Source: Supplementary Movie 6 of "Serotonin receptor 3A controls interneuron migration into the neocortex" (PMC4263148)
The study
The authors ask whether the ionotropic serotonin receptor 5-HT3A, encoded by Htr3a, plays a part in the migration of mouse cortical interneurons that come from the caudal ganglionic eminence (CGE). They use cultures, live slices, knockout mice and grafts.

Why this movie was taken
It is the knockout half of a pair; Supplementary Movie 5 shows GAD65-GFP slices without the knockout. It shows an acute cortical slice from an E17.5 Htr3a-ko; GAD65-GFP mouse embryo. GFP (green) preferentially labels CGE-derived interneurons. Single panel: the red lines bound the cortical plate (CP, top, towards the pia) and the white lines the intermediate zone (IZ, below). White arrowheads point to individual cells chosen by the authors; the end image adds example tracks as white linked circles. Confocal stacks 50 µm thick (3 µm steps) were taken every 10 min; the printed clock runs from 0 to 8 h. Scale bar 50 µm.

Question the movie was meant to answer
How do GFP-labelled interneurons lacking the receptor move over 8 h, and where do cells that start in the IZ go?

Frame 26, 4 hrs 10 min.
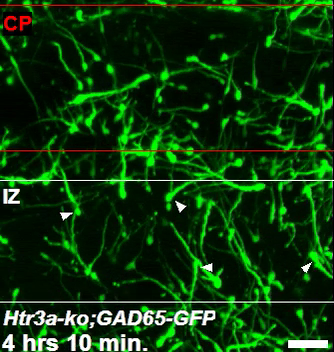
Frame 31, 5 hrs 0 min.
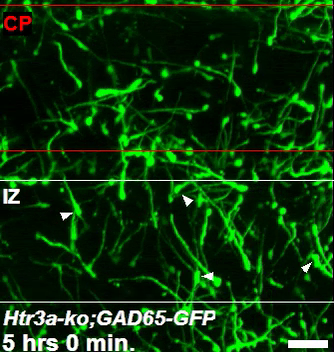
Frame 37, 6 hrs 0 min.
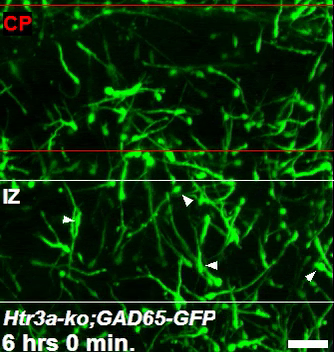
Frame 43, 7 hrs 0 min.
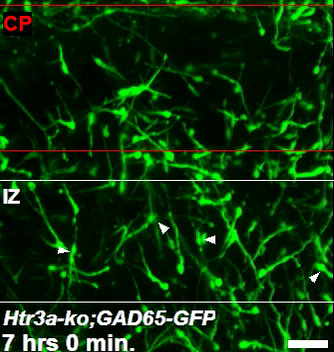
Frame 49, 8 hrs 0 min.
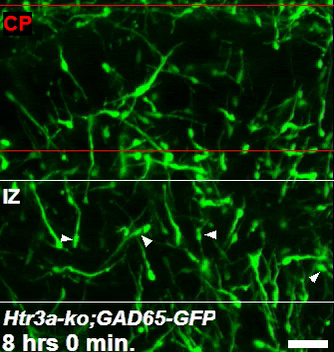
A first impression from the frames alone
The low cell falls back just after a second climber reaches it, so this is either contact repulsion or an identity swap. Seen: the low cell is stalled until a second neuron comes to lie beside it (about 5:40-6:00). The two overlap, then one soma drops 35-40 µm while the other stays with a plateward process. Inference: either contact triggers retreat, or the tracker exchanged the cells and the original low cell is the one that held its plateward position. A swap would remove one of the reversals on which the knockout reading rests.

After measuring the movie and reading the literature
Neuron pulled in its front before follower arrived
One young neuron that drops back after a second one reaches it is most likely the same cell throughout, and it had begun pulling in its front process before the two cell bodies met, although earlier contact through thin processes remains possible.

What could not be tested comes first. The movie is a projection, so the two cells cannot be separated in depth, and encounters with and without reversal were not counted in either genotype. Everything below is one event in one slice.

The event is real. The left marked neuron climbs, then parks. An unmarked neuron comes up from below and the somata lie side by side from 5:20. From 6:00 one soma falls about 50 µm while the other waits and then climbs. Drift does not explain it.

Was the identity exchanged? Probably not. At the three critical frames two strands are separated by a dip in brightness. The marked cell's body and its upper edge slide down the right strand; the other body stays on the left one. The retreating soma also stays the brighter one. A swap would need shorter jumps, so it is not excluded. It would leave the paper's main measure untouched, because both cells are still in the intermediate zone at 8 h.

Did contact cause the retreat? Contact between the somata is unlikely as the first cause. The marked cell's pia-directed process fades from its far end at 4:20-4:40, with the follower's soma about 45 µm away and with a nearby bead and the whole field almost unchanged. The new downward process is another matter: I first dated it before the meeting, but it cannot be told from the follower's body until 5:30, just after the meeting. Contact could therefore still have helped to set the direction. A thin process, probably the follower's, lay along the marked cell long before, so contact between processes remains open.

Comparison cells do not settle this. All four marked cells in the movie change direction, and none of the other three is clearly free of neighbours: cell 2 touches another cell as it turns. Two close passages ended without a turn, one in this movie and one in the control movie.

The sequence resembles the polarity reversal described for cortical interneurons, where a new process forms at the cell body, the nucleus enters it and the old front is withdrawn. The source paper draws the track and counts such cells, but in the passages read does not discuss the event. It is best seen as one example of a known behaviour, with the trigger unknown. The original stacks and a count of encounters in both genotypes would decide.

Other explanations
1. Identity swap (about 12-15%). For: the bodies are only about 5 px apart at f37-38 and a bead at y234-235 on B's strand (f35-36) could become the body at (76,233) in f38; a swap needs shorter jumps than no swap. Against: both would have to change strand in the same 10 min; the right strand descends continuously; brightness order is kept (limited by saturation). If true it would not change the class of either cell: both are in the IZ at 8 h (y200 and y238; border about y180). Only speed and pausing of one cell could change.

2. Soma contact triggers the retreat (about 12%). For: about 40 min abutment precedes the drop, and the downward strand is first resolved 10 min after abutment. Against: the front process is already fading at 4:20-4:40, when B's soma is about 45 µm away.

3. Contact between processes triggers it (about 20%). For: a thin strand, probably B's leading process, lies along A from about f13-22. Other turns do not exclude it. All 4 marked cells change direction, and in none of the other 3 can neighbours be ruled out: cell 2 has another cell's process and body touching it at f32-38, missed by the detector; cell 3 has a soma about 25 µm away with crossing processes; cell 4 has neighbours at 12-19 µm. This corrects my earlier use of cells 2 and 3 as contact-free turns. Against: 2 of 2 close passages looked at without A carried on: marked cell 2 at f8-11 and the control pair. Both may differ in depth.

4. Reversal from the cell itself or a local cue, unrelated to B (about 40%): fits early withdrawal; untested.

5. Drift: excluded in xy; depth not testable.

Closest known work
Nearest: PMC10695954 (2023; one passage opened). It says that branches can form from the soma/swelling, the nucleus moves into the new one while the former leading process retracts, and this includes polarity reversals in migrating cortical interneurons. Same: old front lost, new process, soma moves into it. Differs: no encounter and no Htr3a knockout in that passage. Left as new: one instance in a knockout slice with a follower close by; the order (old front fading before the new process is resolved).
PMC1950908 (2007; passages opened): 11.2% of marginal-zone interneurons turn back after radial glial contact, 73.0% continue. Differs: partner is glia.
PMC7642122 (2020; passages opened): branching and centrosome movement in MGE interneurons under JNK inhibition; no encounters.
PMC4396449 (review; keyword passages opened): no repulsion between interneurons found there.
PMC4761371 (abstract only): contact inhibition of locomotion in other cells.
Contact repulsion of Cajal-Retzius cells is recalled from memory; checks did not retrieve it, so it is only a lead.

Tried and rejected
First examined the wrong marked cell (x200), checks. Soma displacement does not decide identity, since a swap needs shorter jumps. The neighbour detector misses somata and merges blobs (A at f36-40; cell 2's touching neighbour), so its distances of 35-38 µm for cell 2 are withdrawn. The early right-hand signal of a check (20 to 93, f28-31) is withdrawn as evidence of a new process because B's body contaminates it. Fading by bleaching or general focus change was tested and does not explain the loss.

